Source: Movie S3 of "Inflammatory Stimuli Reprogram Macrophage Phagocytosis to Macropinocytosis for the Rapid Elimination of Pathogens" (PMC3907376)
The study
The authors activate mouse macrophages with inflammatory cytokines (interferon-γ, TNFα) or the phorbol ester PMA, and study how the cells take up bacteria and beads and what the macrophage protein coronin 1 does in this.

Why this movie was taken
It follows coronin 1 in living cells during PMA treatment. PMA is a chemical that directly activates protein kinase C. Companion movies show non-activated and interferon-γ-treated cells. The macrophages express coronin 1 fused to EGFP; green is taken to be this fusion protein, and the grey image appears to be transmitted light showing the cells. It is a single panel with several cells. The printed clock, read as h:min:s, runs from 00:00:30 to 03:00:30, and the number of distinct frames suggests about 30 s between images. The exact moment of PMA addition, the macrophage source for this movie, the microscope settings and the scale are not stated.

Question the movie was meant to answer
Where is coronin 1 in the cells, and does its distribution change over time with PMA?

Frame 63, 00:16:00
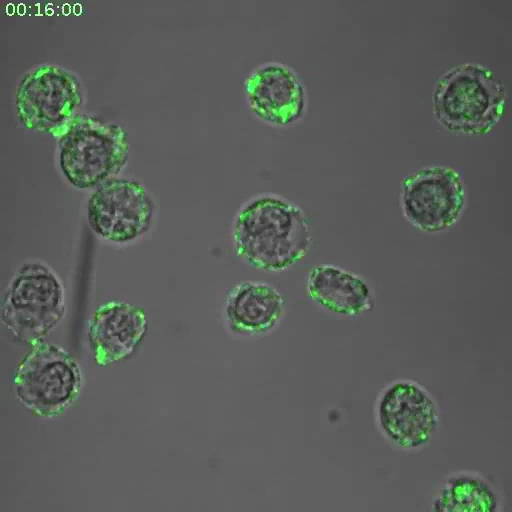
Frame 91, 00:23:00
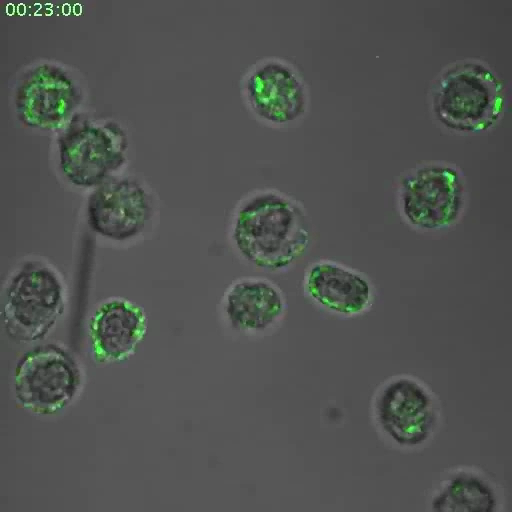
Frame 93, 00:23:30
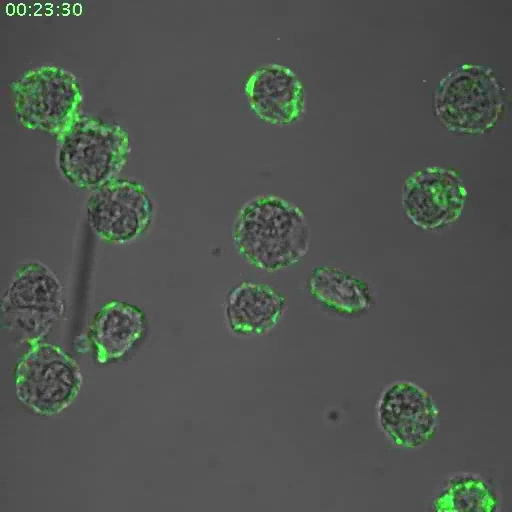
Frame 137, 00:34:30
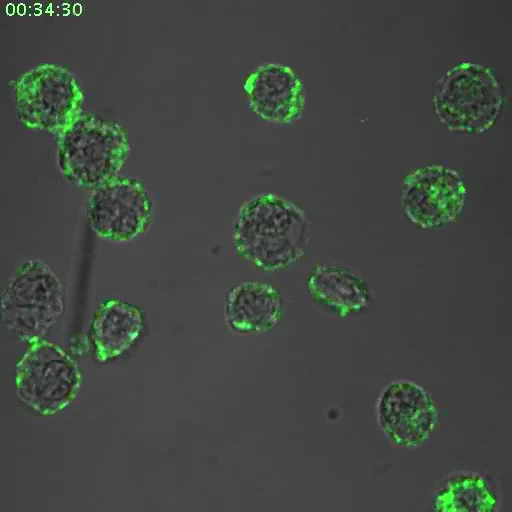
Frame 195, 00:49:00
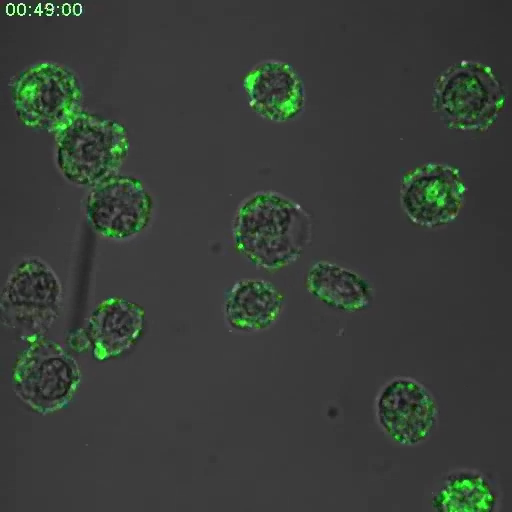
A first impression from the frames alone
The earliest responder builds a persistent off-centre coronin 1 cluster that opens into a ring and closes again. Seen: faint central puncta from about 00:14:00, a clear cluster at 00:23:30, compact and partly looped by about 00:44:30, a small ring near 01:22:00 (frame 330), then compact again and present to the end through several focus states. Nearby cells stay dark inside early on. Inference: lasting more than two hours beside a nucleus-like area, this looks like a stable organelle-associated pool (pericentriolar endosomes, Golgi region or grouped macropinosomes) rather than a passing ruffle. The ring could be a coated vacuole.

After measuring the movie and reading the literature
Coronin 1 gathers in one lasting inner patch
In one PMA-treated macrophage, coronin 1 gathers in a single inner patch that holds its place for over two and a half hours; clear patches were seen in 4 of 13 measured PMA cells and at least 3 of 8 interferon-gamma cells but 0 of 6 untreated cells, while the reported opening and closing of a ring is not supported and the identity of the patch is untested.

What the patch is made of could not be tested: the movie has one optical plane and no organelle, nucleus or centrosome marker. What follows separates what is seen from that.

Coronin 1 normally lines the macrophage cortex. In the cell named by the first reader the interior is dark at first and then acquires one off-centre patch. Registered patch green rises from 5 to 57 at 23.5-25 min and 109 by 40.5-54.5 min, and stays at 100-125; patch/rim climbs from 0.11 to 3.0 and later eases to 2.56. The patch centroid varies by under 2 pixels SD for more than two and a half hours. Before 23 min the course is mixed with focus drift, and total in-plane green also rises, so the exact onset is uncertain. After refocus the patch is bright while several neighbours are still dark inside. It is the first of 4 cells that could be ranked; 9 of 13 could not.

The ring claim fails as stated. Frame 329 has a hole that is absent 30 s before and after. Hole scores do not carry over between frames (0.06), and frame 329 is not in the top twenty. There is, however, a weakly hollow C-shape in averages through the whole movie, occasionally ring-like near 79 and 87 min.

The patch is not unique. Clear patches were seen in 4 of 13 PMA cells and at least 3 of 8 IFN-gamma cells, where they form more slowly beside the nucleus-like area. None was seen in 6 untreated cells. It therefore tracks activation in these three movies, one per condition.

My best guess, about even odds, is a group of coronin-bearing endosomal vesicles, since the paper reports FM4-64- and filipin-positive puncta in fixed IFN-gamma cells and PKC dependence of the move. Two of my own measurements count against it in this cell: the patch lies inside the nucleus-like outline rather than clearly beside it, and its outline joins a cortical spot at 126 and 174 min. A surface fold or cortex above the nucleus therefore remains a serious rival, as does cytoplasmic coronin.

The source paper reports the cortex-to-cytoplasm move, and its Fig 3 already shows dense patches at 2 h PMA. The closest outside result is the pericentrion, endosomes gathered near the nucleus by sustained PKC activation. What is left as new is small: one lasting site in one living cell, and unequal onset among four cells. Rab11, a nuclear dye and z-stacks would decide it.

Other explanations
1) PKC-induced perinuclear recycling-endosome cluster ('pericentrion', 15-60 min), a specific form of the best guess: about 15%, counted within the 50%. Stimulus and place are similar; timing is only conditionally similar because the time of PMA addition is unknown. No marker.
2) Soluble or cytoskeletal coronin 1 in organelle-poor or perinuclear cytoplasm. For: broad IFN-gamma wedges; supernatant fractionation. Against: compact in the target, 112 vs 30 elsewhere inside. About 20%.
3) Dorsal ruffle, surface infolding or cortex over the cell top, in the optical plane. For: it overlies the nucleus-like outline, joins the cortical spot at 126 and 174 min, and appears as focus drifts. Against: fixed for >2.5 h after refocus. About 25%.
4) Focus, display or compression artefact for the whole patch: about 5%. Neighbours do not change in step and it lasts through later focus states.
5) One vacuole that inflates and closes at ~82 min (first reader's ring): about 3%.

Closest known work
PMC3907376 (source, opened in passages): nearest result. Same movie, same cortex-to-cytoplasm move, and fixed cells with dense patches; left over is only that one patch can hold one site for >2.5 h in a living cell and that onset differs between cells.
PMC3823608 (opened in passages): sustained PKC activation over 15-60 min, including by phorbol ester, forms a perinuclear endosome cluster; differs in cargo (EGFR) and cell; coronin 1 not in passages read.
PMC5604983 (opened in passages): PMA moves PKC-alpha-GFP to juxtanuclear RAB11 endosomes; no coronin in passages read.
PMC5353622 (opened in passages): coronin 1A near the plasma membrane in osteoclast precursors; regulates lysosome secretion.
PMC5874285 (opened in passages): coronin review, no such patch in passages read.
PMC4310286 (opened in passages): PMA macropinocytosis in macrophages, no coronin.
PMC8203412, PMC10354229: abstracts only; perinuclear endocytic clustering, no coronin.

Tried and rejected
First core/rim ratio was dominated by the focus loss before 23 min and by loose masks; replaced by the registered patch measure. Per-frame ring score: no persistence. Odd/even averaging: shallow hole repeats in 3 of 15 windows, none at the claimed time. Fine texture inside the patch correlates 0.08 at 30 s against 0.31 for the rim; fast turnover and noise/compression cannot be told apart.
Contrary counts: 9 of 13 PMA cells gave no clean patch by my measure; 'ur' and 'left' showed little or no rise, and time-averaged images were made only for the 4 positive cells, so 4 of 13 is a floor. The 'big' spot in a check fell on the rim; its patch rests on averaged images. IFN-gamma index: 'right' 0.55 -> 4.41, 'centre' 1.22 -> 4.12, 'botL' 0.25 -> 3.06, 'topL' 0.27 -> 2.05; but 'low' peaks at 2.34 and falls to 1.21, and 'mid', 'left', 'botR' end at 0.41, 1.37, 0.54. Control: 'f' reaches 1.61 once, ends 0.92; the other five stay at or below 0.77. Those masks were approximate.

